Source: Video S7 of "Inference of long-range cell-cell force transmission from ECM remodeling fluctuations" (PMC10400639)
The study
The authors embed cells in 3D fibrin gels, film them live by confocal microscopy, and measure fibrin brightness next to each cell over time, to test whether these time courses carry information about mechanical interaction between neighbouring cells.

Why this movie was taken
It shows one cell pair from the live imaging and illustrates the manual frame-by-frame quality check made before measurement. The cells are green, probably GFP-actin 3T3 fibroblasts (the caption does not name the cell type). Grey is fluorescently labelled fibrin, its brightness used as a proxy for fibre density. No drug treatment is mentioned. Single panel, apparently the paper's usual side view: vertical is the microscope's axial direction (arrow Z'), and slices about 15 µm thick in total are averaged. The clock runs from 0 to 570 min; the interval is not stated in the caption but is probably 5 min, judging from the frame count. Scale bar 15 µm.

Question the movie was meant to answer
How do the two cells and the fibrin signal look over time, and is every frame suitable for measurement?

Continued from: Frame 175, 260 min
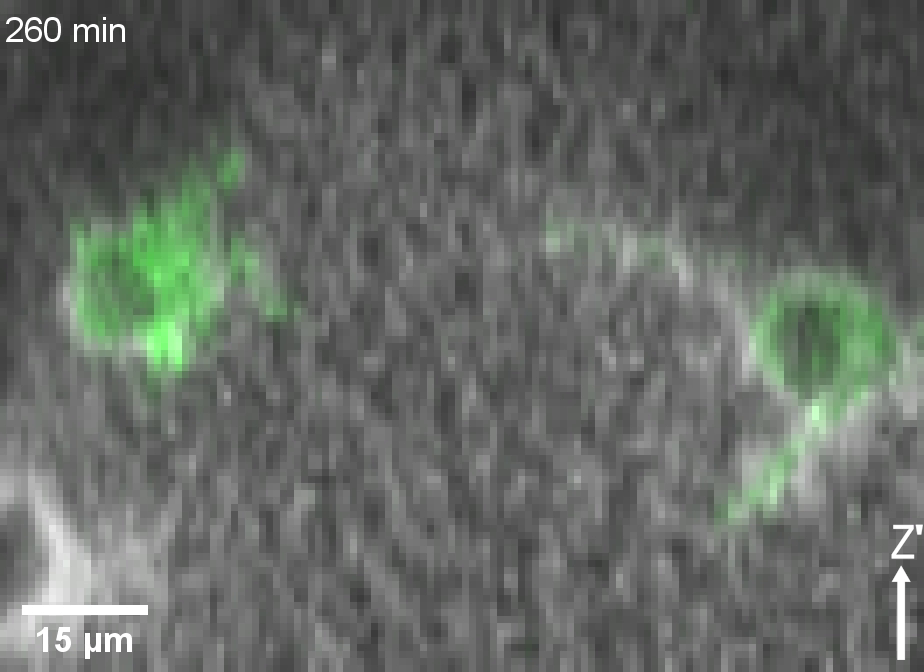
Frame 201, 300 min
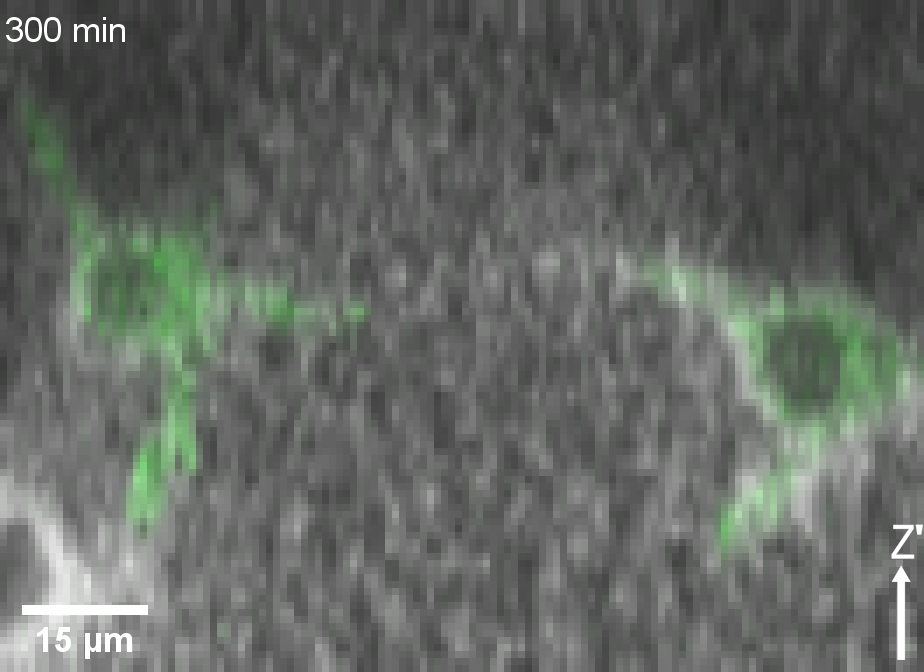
The left cell shifts from one leading process to several, probably testing how firmly the gel holds in different directions. My 260 min reading that it had given up its upper inward protrusion was premature: actin reaches about 23 µm along that path again at 270 min, then fades by 300 min. An upper outer process, present from 270 min, reaches about 17 µm. Underneath, actin fragments at 280 min become a thin shaft that thickens and forks, extending about 22 µm. The process toward the partner breaks into spots, then regrows to about 18 µm.

The right cell becomes teardrop-shaped as actin fills the base of its inward process beside thickened fibrin, which fits pulling through adhesions there. Actin in the outer part fades, shortening the visible process to roughly 14 µm while a faint fibrin trace remains beyond it. Its lower process holds, and the body shifts 2–3 µm that way, but the gel beside it moves about 2 µm too, so this is mostly drift. The left cell is the one that departs from the gel: its surroundings drift about 2 µm deeper while its body moves 1 µm or less, as if held back by its upper processes. About 33 µm separates the facing tips, and no band joins them.

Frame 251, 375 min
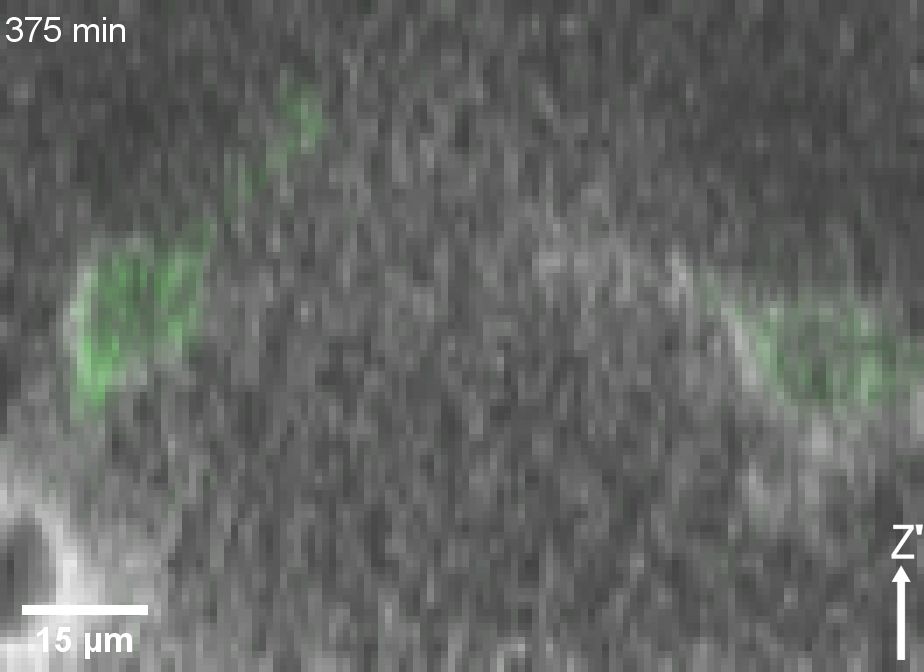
The left cell drops most of its competing processes and keeps an upper inward one, while actin shifts late to its lower outer corner. Its upper outer process is gone by 310 min and the one toward its partner breaks into spots. Actin underneath merges from two tips into a single shaft about 20 µm long by 335 min, then thins and is gone by 375 min, probably through lost adhesion. The upper inward process regrows by 325 min, reaches about 25 µm and persists, patchily. The repeated use of this path suggests a favourable fibre track or lasting adhesions.

The right cell withdraws its lower process between 300 and 325 min, and actin retreats to the base of its inward one. Fibrin nonetheless stays dense in both places, so some remodelling probably outlasts the protrusion, although dim actin could still hold it.

Actin signal falls steadily in both cells from the start of this interval, by about 40–50% at 335–345 min, and the gel's fibrin texture loses contrast with it. A shared fall in both labels points to imaging rather than actin loss, and may hide thin processes. No fibrin band joins the pair.

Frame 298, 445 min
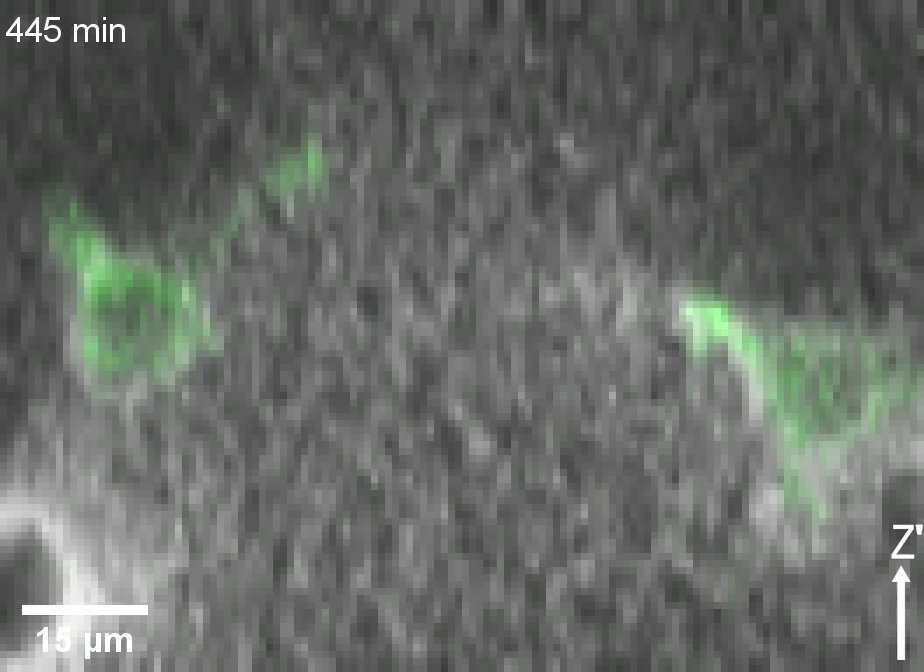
The right cell re-protrudes along both fibrin-rich paths it had kept after its actin withdrew, which supports my earlier idea that remodelling outlasts a protrusion and can guide the next one. Underneath, actin gathers by 385 min, lengthens to roughly 17 µm by 420 min, then shortens to about 8 µm. The inward process fluctuates before ending as an actin-rich tip about 10 µm out, on the same fibrin strand. Renewed polymerisation and pulling through adhesions there are likely, since actin is enriched relative to the body. The right body also shifts about 4 µm along the axis toward its lower process, but the gel beside it moves almost 3 µm, so only about 1 µm could be traction. The left moves only about 1 µm, lagging its own surroundings, as if held by its upper processes.

The left cell's upper inward process is nearly lost by 410 min, as short points sprout around the body. The lower ones vanish, while the inward process regrows to about 20 µm and an upper outer one reaches 9 µm, again reusing earlier paths.

Fibrin brightens by about a fifth at and above the cells at 380–385 min while the deepest gel dims, then reverses by 395 min. So abrupt and field-wide a change is an illumination effect, not brief densification. No fibrin band joins the pair.

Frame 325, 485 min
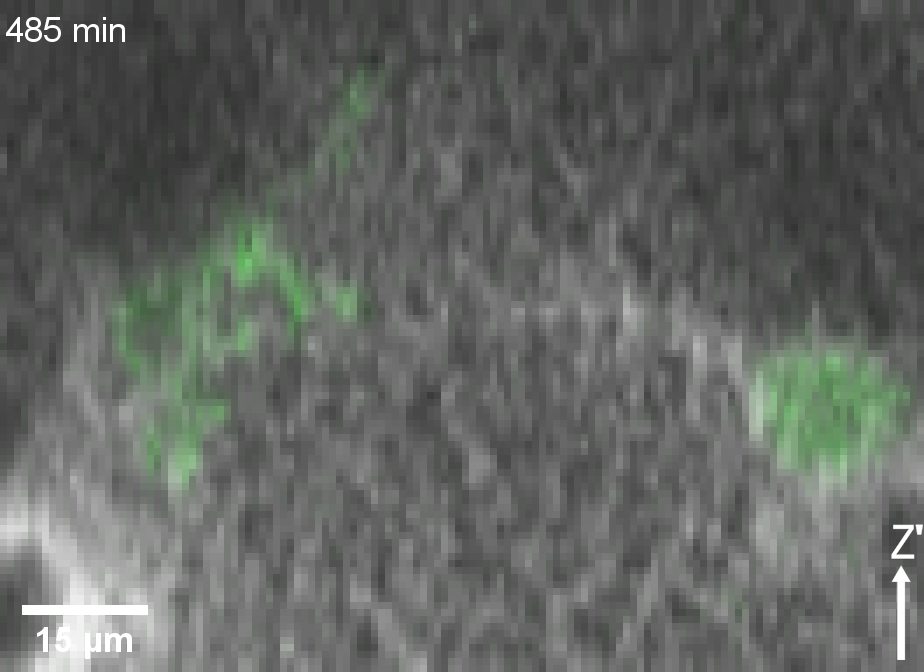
The two cells switch roles: the right cell lets go and rounds up while the left spreads and branches. The right cell's lower process is gone by 465 min and its inward one by 480 min, and its actin then fills the body evenly instead of outlining a dim interior. Loss of adhesion or early mitotic rounding could explain this; no division is visible. The fibrin strand facing its partner survives without visible actin, the best evidence yet that some remodelling is lasting.

In the left cell, a lower spike and the upper outer process are lost by 465 min. Actin shifts into the base of its upper inward process, which sprouts a branch toward the partner, longer by 485 min. A new lower process appears at 480 min. The outer edge advances about 4 µm inward, mostly after 470 min, leaving fibrin behind, so traction along these processes is likely. Shared downward movement is mostly drift.

About 20 µm separates the new branch from the strand's visible end, without a continuous band.

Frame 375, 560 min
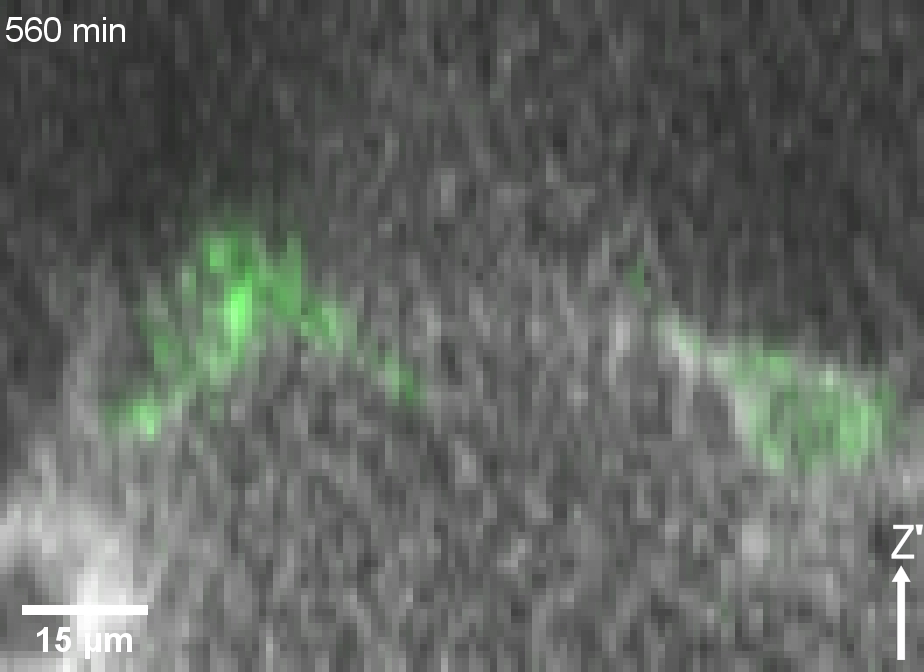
The right cell was rounded only briefly and is re-engaging fibrin it had already remodelled. It stays round to 505 min, widens along its outer side at 510 min, then tapers toward its partner from 535 min, with cortical actin again outlining a dimmer interior. The taper meets the fibrin strand that outlasted its last process, and fibrin there is dense, consistent with renewed adhesion and pulling. An actin spot near the strand's far end may be a thin tip. Mitotic rounding now looks less likely, though a daughter outside the view cannot be excluded.

The left cell trades its long-reused upper inward process, gone by 520 min, for the branch facing its partner, which lengthens from about 15 to 25 µm. Its lower process is lost by 510 min. Its body gathers around the branch's base as the outer edge advances inward, so traction is likely; by 560 min a new actin-tipped process points to the lower outer side.

The branch now comes within about 15 µm of the strand's clear part. A faint, patchy fibrin ridge lies in that gap, 12–19% brighter than gel on either side, weaker than the strand but slightly above ordinary texture. It may be early fibre alignment, but it is not a dense band and does not show that force passes between the cells. Actin dims in both cells near 545 min, probably acquisition.

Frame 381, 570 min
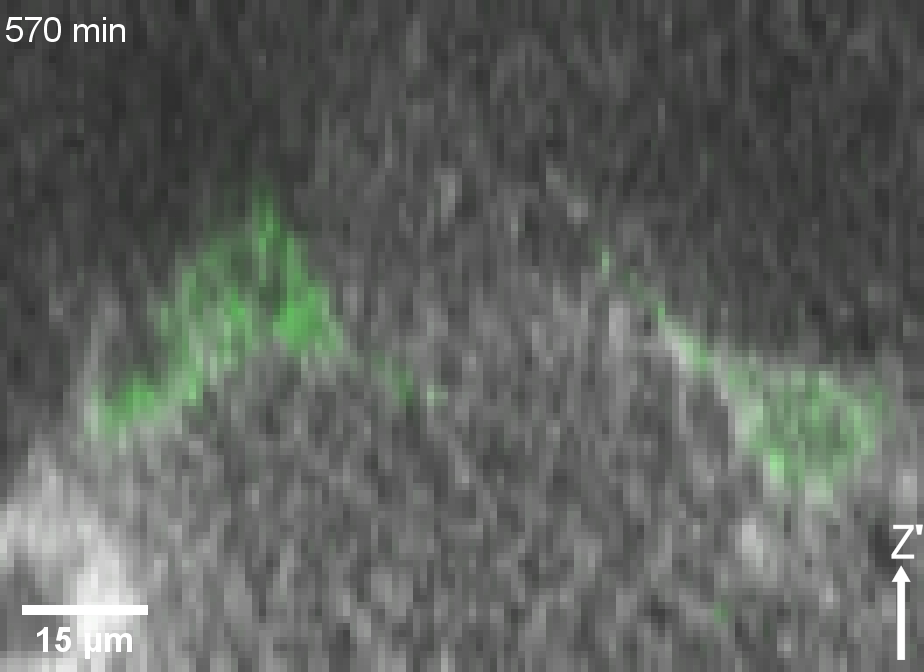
Both cells end the movie elongated and engaged with fibrin, but without a shared dense band. The right cell's actin now runs almost continuously along its fibrin strand to a tip about 22 µm from the body, with fibrin spots continuing beyond. This supports the 560 min spot as part of a thin process and fits renewed polymerisation and adhesion along remodelled matrix, although the strand angles above its partner's branch.

The left cell is pulling itself into an arch between two opposed processes. Its lower outer process thickens and lengthens by 2–3 µm beside fibrin-rich matrix, probably under traction. Actin leaves the body's bright central patch and gathers at the base of the inward branch, whose tip swells at 565 min and then fades to fragments, so that contact looks weak. A new actin-rich point rises from the top.

About 25 µm separates the facing actin tips, and the fibrin ridge between them remains faint, about 15% above the gel on either side. Local remodelling is clear, mechanical coupling is unproven, and the earlier drift and brightness jumps justify frame-by-frame checking.

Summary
Fibroblasts in fibrin extend actin-driven protrusions, grip fibres through integrins and pull with actomyosin. From other work, contraction densifies fibrous matrix and can form bands between cells (PMC11244807). Here both cells start nearly spherical, about 80 µm apart, in almost unremodelled gel. Until about 100 min they mostly extend short points, many lasting only minutes. Fibrin beside the right cell's inward edge rises from about 1.3 to 1.5–1.6 times gel at the same depth by 45–55 min, and its first sustained process is built by 85 min. The left cell sends out a process about 25 µm long by 170 min, then keeps replacing its processes.

From 195 min the right cell's inward process follows a fibrin strand. The strand keeps its contrast, about 20% above the gel on either side, when actin withdraws (325–375 min) and when the cell rounds up (480–505 min), then hosts new protrusions, so some remodelling probably outlasts the protrusion. By 570 min the left cell is arched and its body is about 15 µm nearer its partner. A faint, patchy fibrin ridge (12–19%) lies between its branch and the strand from about 500 min, but no continuous dense band joins the pair. In the band-forming pair of Video S4 the same contrast reaches about 50%.

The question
Partly answered. The cells change from round (0, 45 min) to branched or tapered (170, 570 min), while fibrin becomes locally dense, most clearly along the right cell's inward strand (375, 570 min).

Not every frame is suitable: the movie's caption says several time frames had an illumination artefact and were excluded. The exact frames are not named. The strongest candidates are 10–30 min (deep gel dark, upper gel bright), 35–40 min (both labels dim, texture flattened), 105–135 min (an abrupt loss of contrast with bright deep gel) and 380–385 min (sudden brightening). Shorter actin changes (45, 180, 260, 545 min), a long actin dip from about 285 to 400 min and nearly 20 µm of axial gel drift could also mimic biology. The fibrin-rich neighbouring object and processes leaving the view could bias local measurements. Mechanical coupling cannot be judged from this pair alone.

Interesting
1. The right cell re-protrudes along fibrin it had already densified (385–445 and 535–570 min). Matrix may act as a mechanical memory guiding later protrusions. Other cells leave irreversible densification in fibrin within minutes to an hour (endothelial cells, PMC6472805), which makes this plausible. I am moderately confident; hidden thin processes could explain it. Test by disrupting actin and checking whether the strand persists, then washing out the drug; ablating the strand should redirect protrusions.

2. The left cell's upper inward path is reused repeatedly (170–445 min), then replaced by a branch facing its partner (485–570 min), as its body moves inward and a faint ridge appears in the gap. It might be sensing tension or aligned fibres in its partner's direction. Confidence is low: this is one pair, the ridge is barely above gel texture, and the branch finally does not point along the strand. Test by ablating the partner, or comparing protrusion angles in pairs and isolated cells.

3. The neighbouring fibrin-rimmed object shows a radiating strand by 90–105 min. It may be an unlabelled contractile cell loading the same gel. I am moderately confident. Test with a membrane dye, traction mapping and local myosin inhibition.

